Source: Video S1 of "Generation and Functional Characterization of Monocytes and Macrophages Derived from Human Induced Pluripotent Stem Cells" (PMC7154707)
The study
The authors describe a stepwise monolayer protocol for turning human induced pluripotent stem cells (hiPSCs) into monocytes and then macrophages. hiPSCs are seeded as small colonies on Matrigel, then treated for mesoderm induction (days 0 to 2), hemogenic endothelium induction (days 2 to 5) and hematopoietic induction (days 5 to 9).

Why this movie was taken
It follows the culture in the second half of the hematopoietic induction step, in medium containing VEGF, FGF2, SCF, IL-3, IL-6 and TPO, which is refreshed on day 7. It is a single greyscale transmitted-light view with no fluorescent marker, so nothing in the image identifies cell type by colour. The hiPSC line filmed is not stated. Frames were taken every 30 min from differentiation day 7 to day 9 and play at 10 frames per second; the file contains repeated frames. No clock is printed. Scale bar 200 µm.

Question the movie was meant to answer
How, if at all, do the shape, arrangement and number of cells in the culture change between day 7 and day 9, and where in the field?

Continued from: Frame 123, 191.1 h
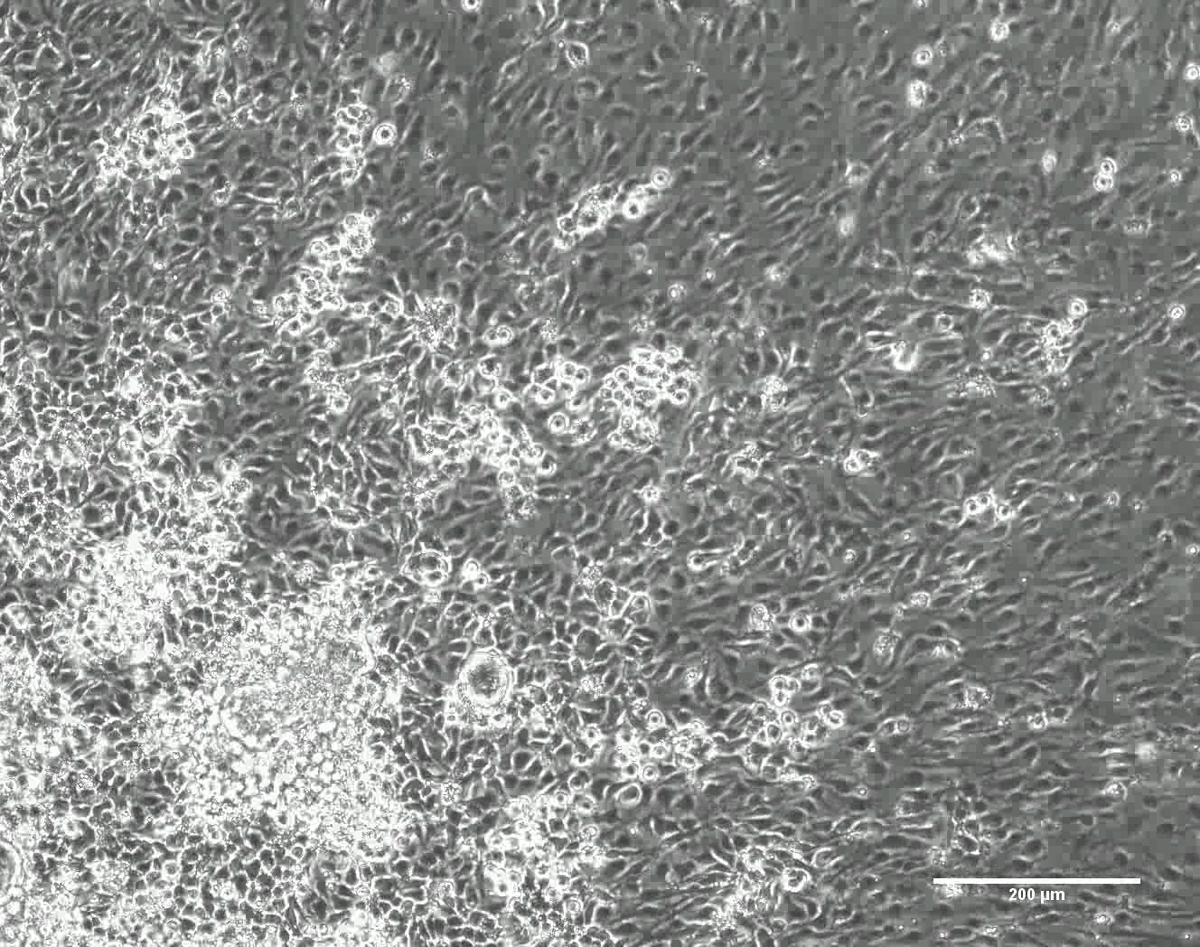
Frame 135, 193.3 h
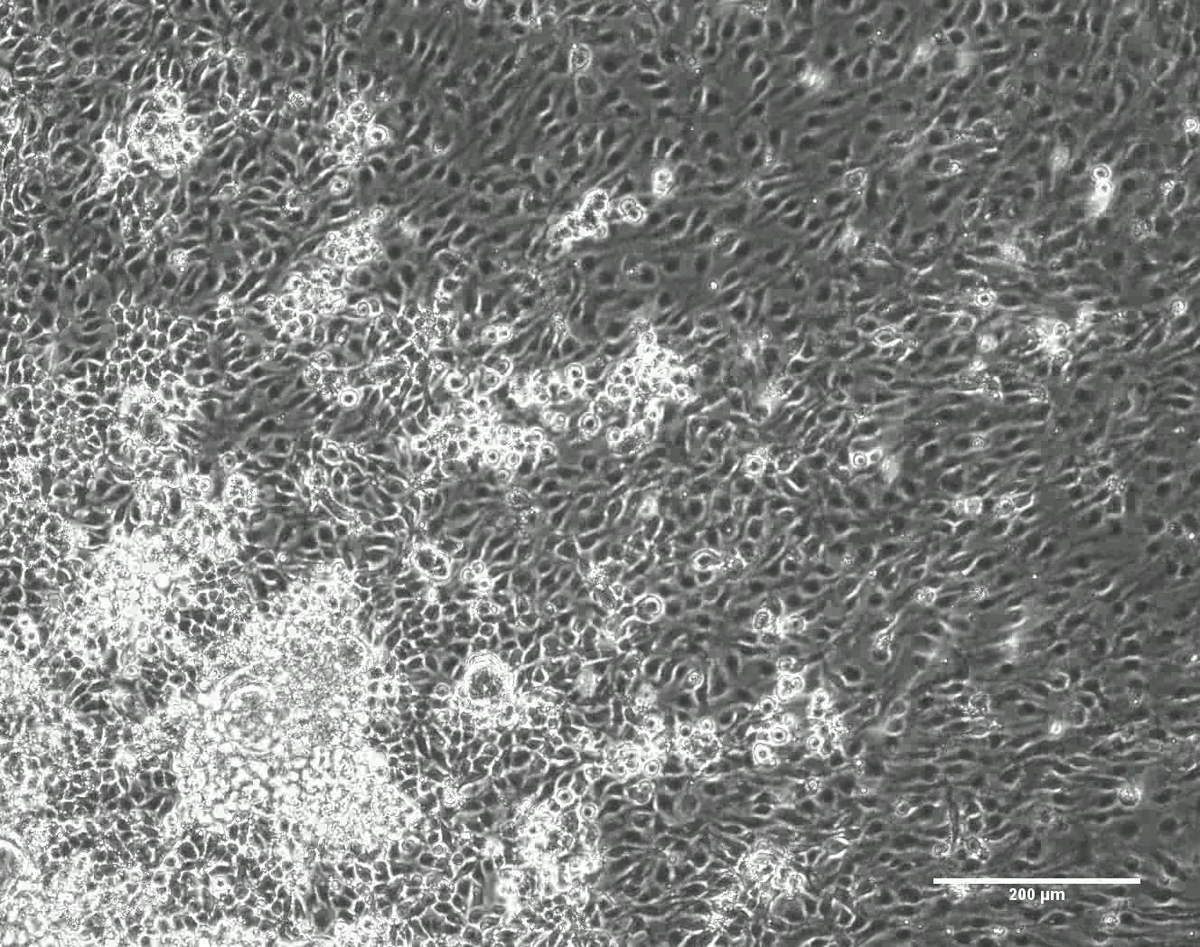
A few round cells in the sparse outer zone are shifting above the sheet, which fits progenitors with a weak hold on the layer. One blurred body appears there by 191.8 h and then stays put. Between 192.9 and 193.3 h, a sharp sphere beside a small clump smears, a bright blurred body leaves its place beside an oval adherent cell, and another blurred body shows up nearby. Loosely held cells drifting over the sheet would do this. The focal change in the same step also blurs raised cells, and dying cells could detach the same way. Several neighbours, including the touching pair near the outer margin, do not move, so tethering is uneven.

Between core and periphery most round cells remain held. The paired clusters are now nearly continuous with the neighbouring patch, while one cell at the end of the outlying row sits apart.

The core stays in place. The curved outlines within it, already traceable two hours earlier, tighten from 192.9 h into a nearly closed ring, and a rounded, dark-centred group becomes clear in the dense sheet nearby. These may be further domes or rosettes, though focus could be revealing existing structure.

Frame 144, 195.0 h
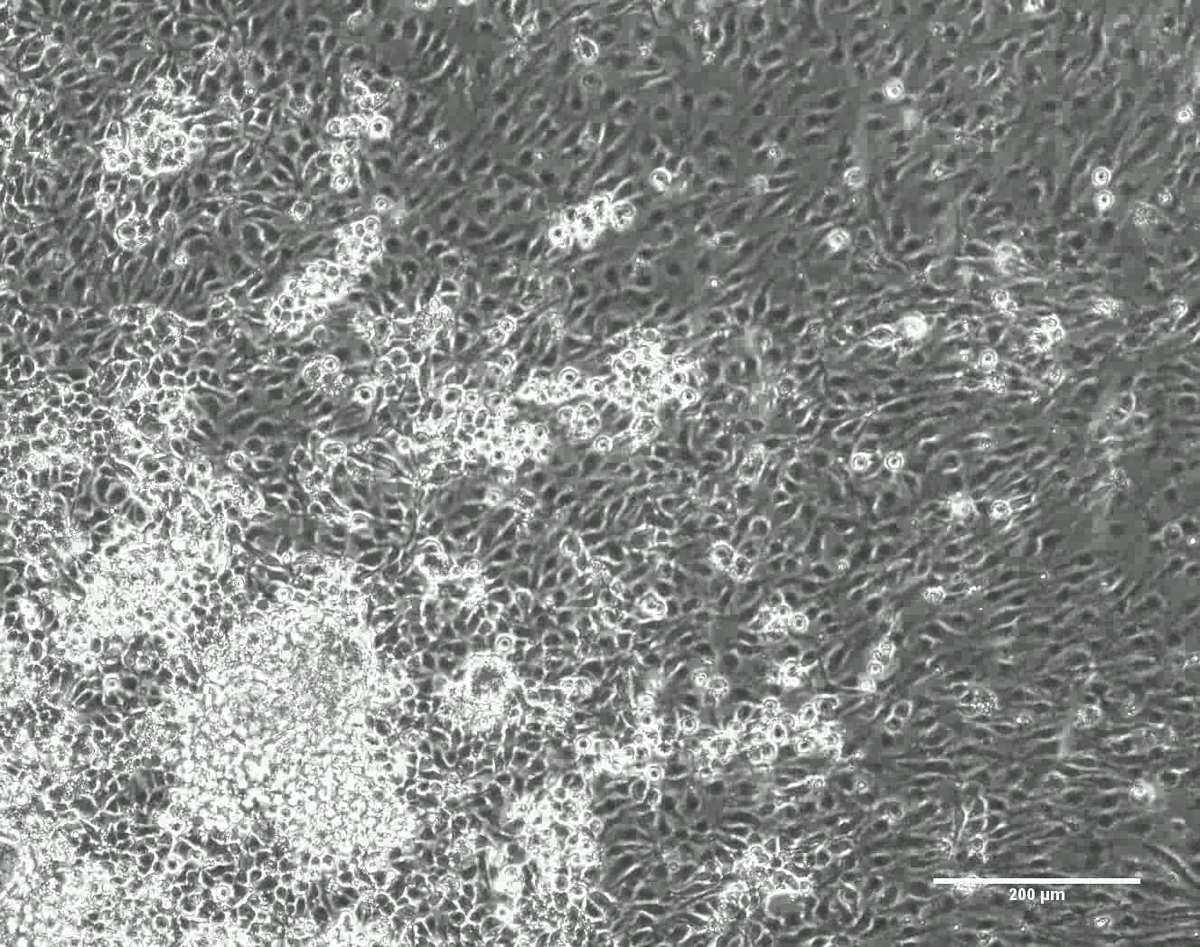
Most round, hematopoietic-like cells remain held near the layer even as a few come and go. In the sparse outer zone, some cells blurred at 193.3 h resolve into separate spheres, including a well-spaced pair visible from 193.7 h, so they had been raised above the sheet rather than lost. Another blurred body near the outer margin persists until 194.8 h but is gone at 195.0 h, making it a candidate for local release, though dying cells can also detach.

Local gains continue: a bright sphere appears on or beside an oval adherent cell by 194.5 h, and a slender group becomes distinct nearby along the spindle cells. Rounding up or settling explains such speed better than repeated division. Clusters nearer the core still stay in place.

The core's curved outlines persist through 194.8 h, favouring real internal folds or cavities; their final fading accompanies a higher focus. The dark-centred group in the dense sheet does not stay distinct, weakening its reading as a new dome.

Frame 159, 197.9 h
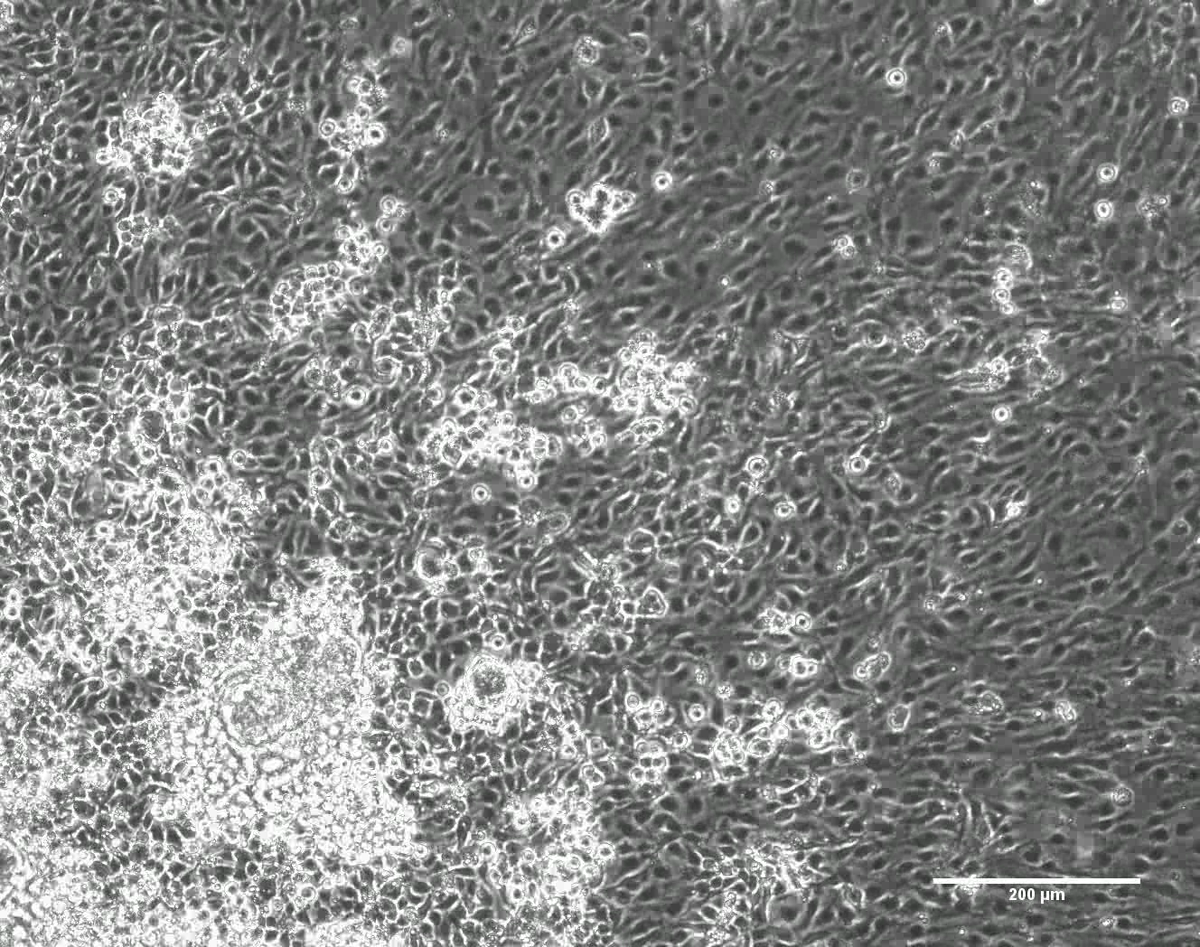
The round, hematopoietic-like cells are now dispersing as well as clustering, which fits progenitors that cohere weakly with each other but still touch the layer. The outlying row contracts by 196.9 h into a compact ring-like group, and by the end a single sphere sits clear at its inner end. The chain on the core's outer flank breaks into smaller groups, and the inner cluster beyond the core spreads into a flatter patch. Near the outer margin, the pair that had formed near 189 h comes apart by 196.9 h and both cells stay round.

Isolated spheres also appear in the middle zone: two just below the main clusters by 196.9 h, and a loose trio farther out by 197.5 h. They hold roughly the same places afterwards, so they probably rounded up locally or settled there after drifting. Not every bright cell lasts: the sphere on the oval adherent cell gives way to a dim, granular body, consistent with death or departure.

The core's curved outlines return from 196.0 h and persist, strengthening the case for real internal folds or cavities. Beside it, round cells are filling in the polygonal layer that leads to a second dense mass at the field's edge. The adjacent ring keeps its place, its dark centre now bounded by a thick, bright collar, as expected of a dome or rosette.

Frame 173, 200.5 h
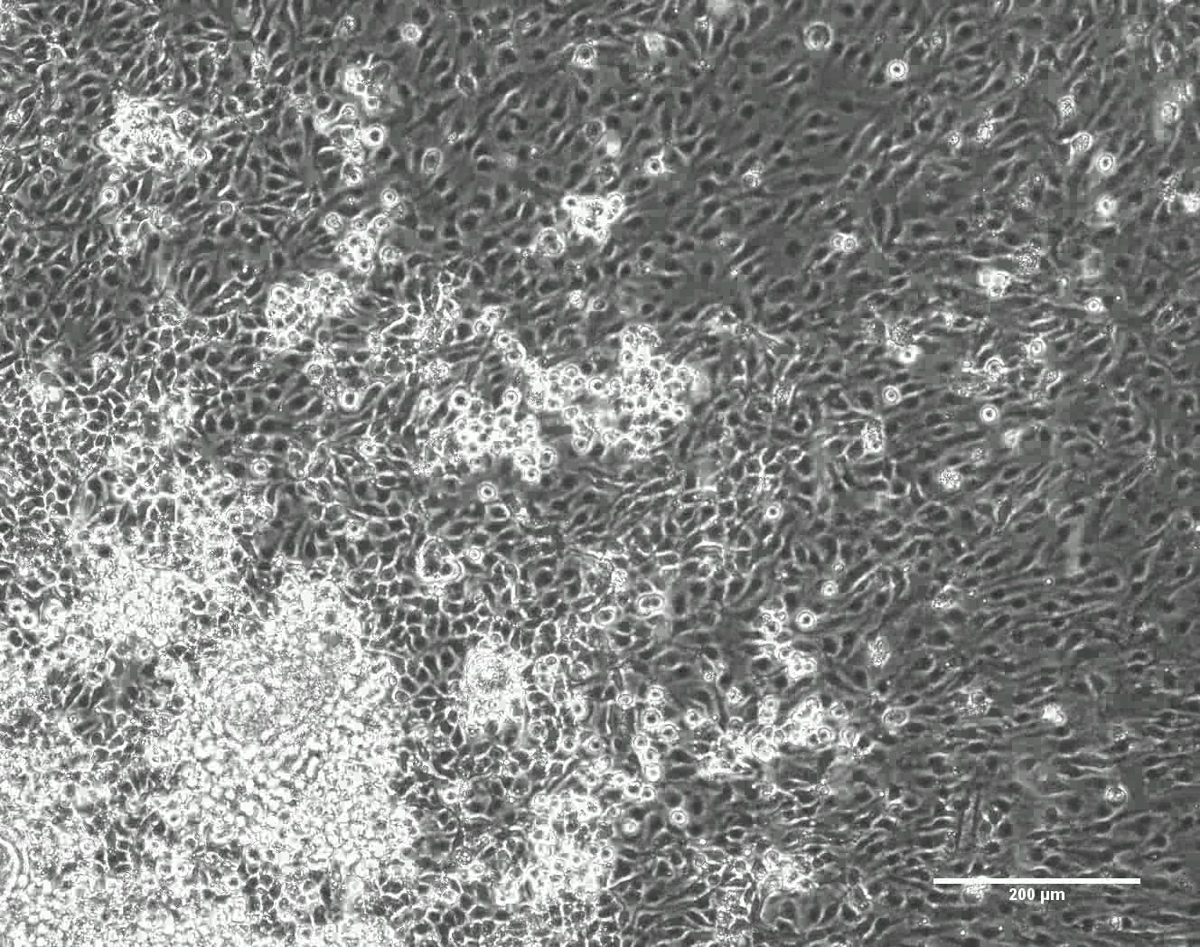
The dome or rosette beside the core closes at the end of this interval. Its broad dark centre stays open and round until about 200.1 h, then is replaced by a small granular mound at 200.5 h. Fluid loss with wall contraction is plausible at this speed, as is inward crowding of cells; because the change comes in the last step, focus may add to it. The core's curved outlines fade from 199.2 h but stay faintly traceable, so they need not be collapsing.

Around the core, round cells are spreading over the polygonal layer. Dense round-cell cover of the strip between the core and the second mass at the field's edge rises from about two fifths to over half, through local rounding up, division or spread from the core.

The round, hematopoietic-like cells still cohere selectively. The paired clusters now form one cobbled band of distinct spheres, and the outlying ring-like group closes its central gap, showing how readily these cells rearrange. The loose trio in the middle zone has broken up, with one sphere left near its former place and another farther toward the core's outer flank, so its members were only loosely settled. The sphere below the main clusters and the spaced pair near the outer margin stay put, consistent with uneven tethering. Widespread release is still not visible.

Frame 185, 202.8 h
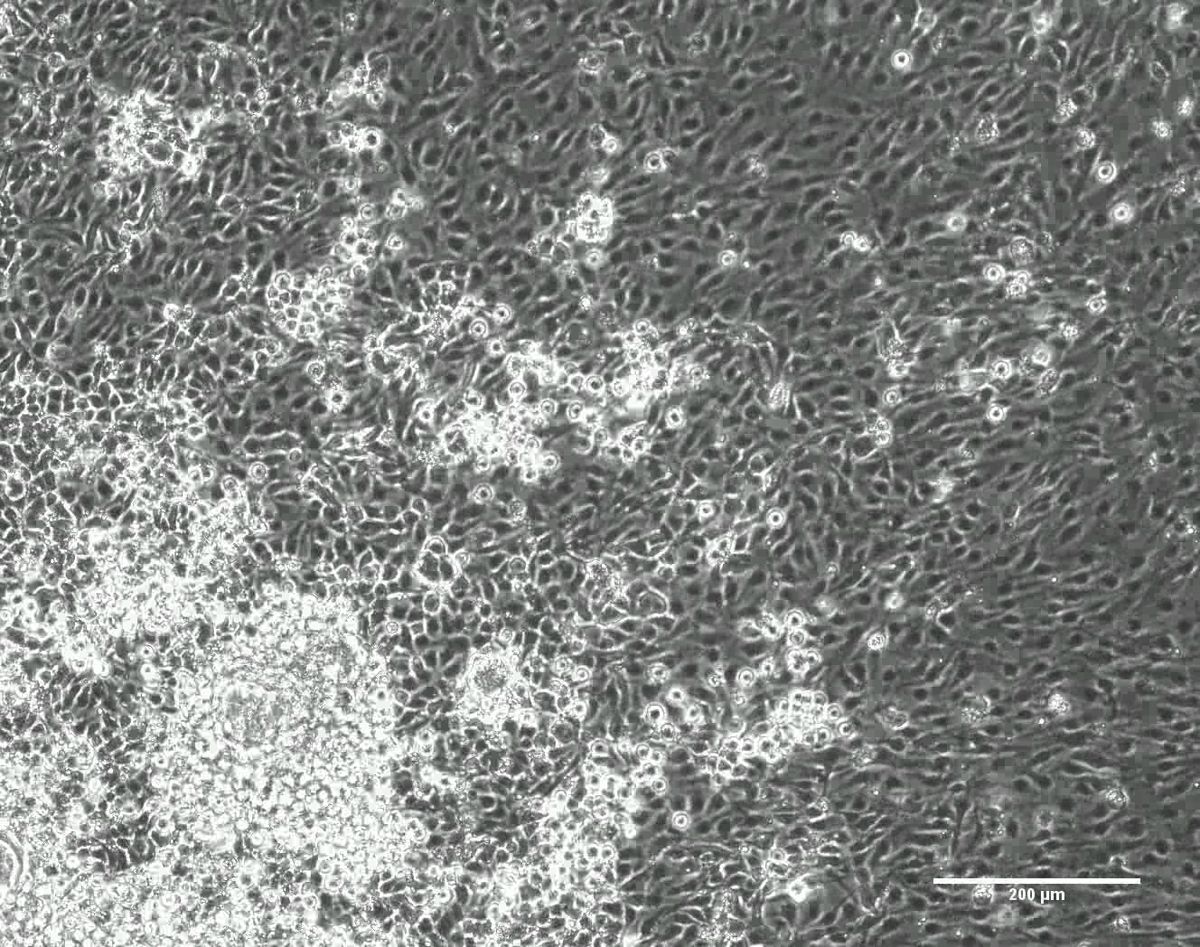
The round, hematopoietic-like cells are loosening from one another while still staying over the layer, and their number is rising. In the sparse outer zone, isolated spheres become commoner than in the previous interval. Beside the core, round cells now cover roughly two thirds or more of the polygonal strip leading to the second dense mass, so the population is expanding sideways as well as reshuffling; emergence, division and spread could all contribute.

The cobbled band formed by the paired clusters opens from about 201.3 h into a patchier group, leaving several separate spheres along its edges. On the core's outer flank, an angular clump resolves into distinct spheres by 201.6 h, while its neighbour packs into a grape-like mass. Such opposite changes side by side fit weak, shifting adhesion better than a steady course toward release.

In the middle zone, a bright cell appears near an established sphere at 201.3 h, rounds clearly by 201.6 h and remains to the end. Local rounding up or arrival from above is likely, and mitosis is not yet excluded. The sphere below the main clusters and the spaced pair near the outer margin persist, with the pair shifting only slightly.

The former dome stays a granular mound with a small, variable centre. Its failure to reopen broadly supports lasting closure, whether by fluid loss or cell crowding.

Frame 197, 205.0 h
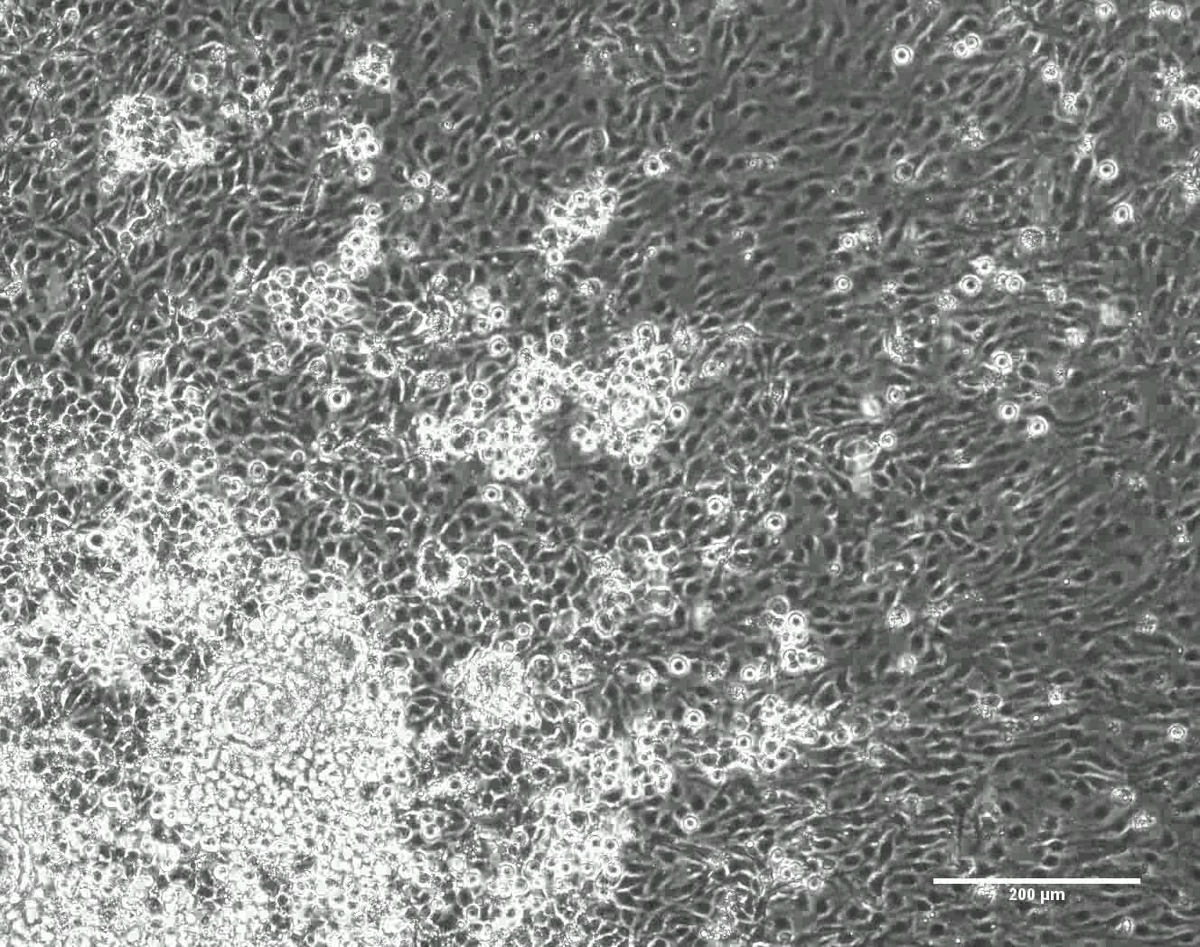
The round, hematopoietic-like cells are regrouping again, so the last interval's loosening was reversible. From about 203.9 h the patchy band beyond the core packs into two dense lobes of distinct spheres, joined by a narrow bridge. Over the same period the grape-like mass on the core's outer flank spreads into a looser group along the layer, and the outlying closed group lengthens obliquely. These opposite changes again suggest weak, shifting adhesion among the cells. Growth continues around the core, where round cells now cover about four fifths of the strip toward the second dense mass, so the two masses are joining.

In the middle zone, two separate spheres stay round and nearly in place, probably including the one that appeared at 201.3 h, which would make simple mitosis unlikely. The spaced outer pair is also still tethered, while blurred bodies over the spindle cells suggest others are raised or drifting; mass release is still absent.

The former dome fills into a pale, rounded mound, supporting lasting closure. Inside the core, concentric outlines sharpen by 204.7 h, so the folds or cavities there have not collapsed, though focus may affect their clarity.

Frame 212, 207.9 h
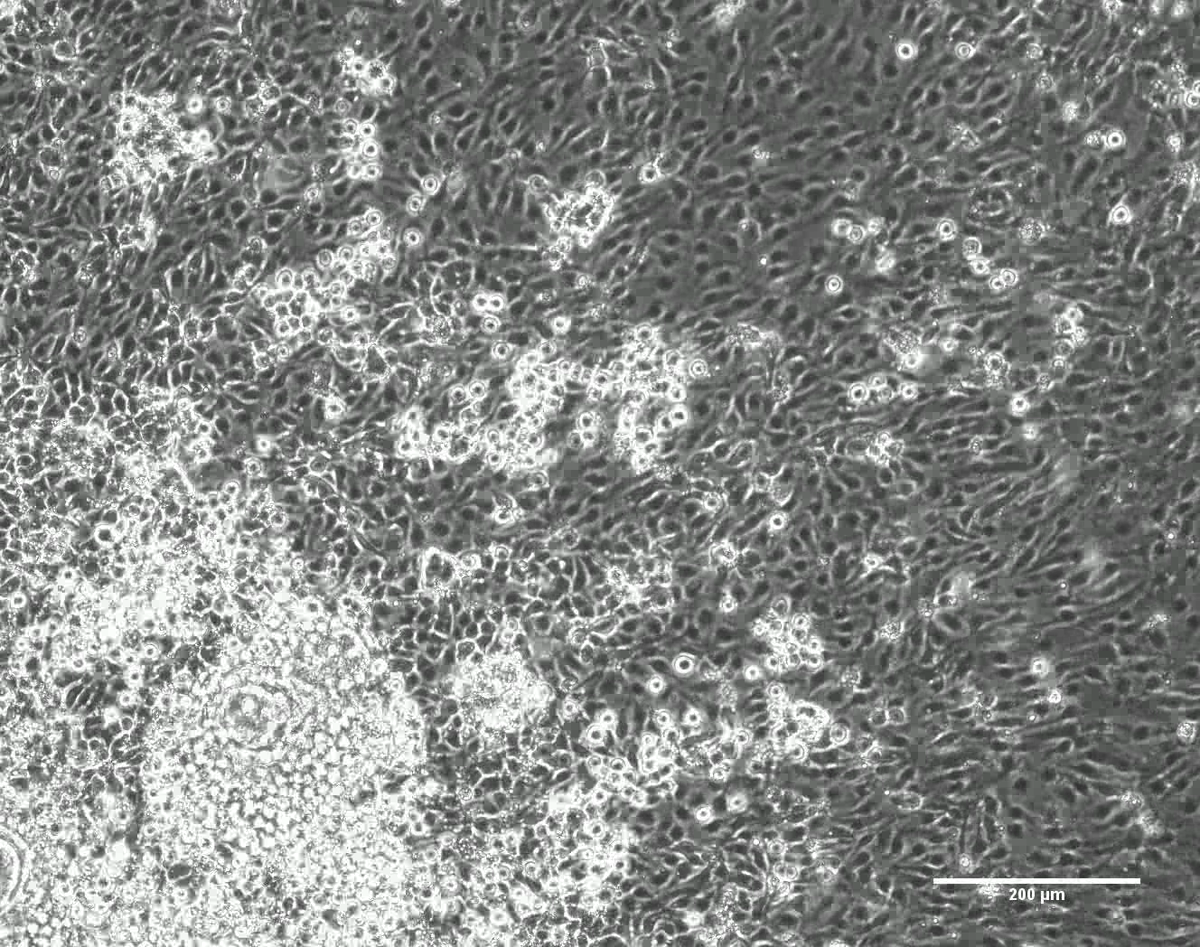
Round, hematopoietic-like cells are still exchanging neighbours rather than leaving together, and contacts among them remain weak and reversible. The two dense lobes beyond the core merge into a broad band by about 206 h. The band then opens again, leaving the outer lobe as a looser strip of distinct spheres by 207.9 h. On the core's outer flank, the group re-sorts into compact clumps with single spheres between them, while the outlying group regains a central gap.

In the sparse outer zone, several spheres come to lie in a short row along the spindle cells by 207.9 h. Gathering or settling explains this more easily than repeated division, and blurred bodies nearby suggest that some cells are loose above the sheet.

In the middle zone, one of the two spheres loses its crisp rim from about 206.6 h and is indistinct by the end, through re-spreading, death or departure; the other persists.

The former dome remains a closed granular mound. The core keeps its concentric outlines, supporting stable internal folds or cavities, and its round, densely packed cells look more distinct, though focus may contribute.

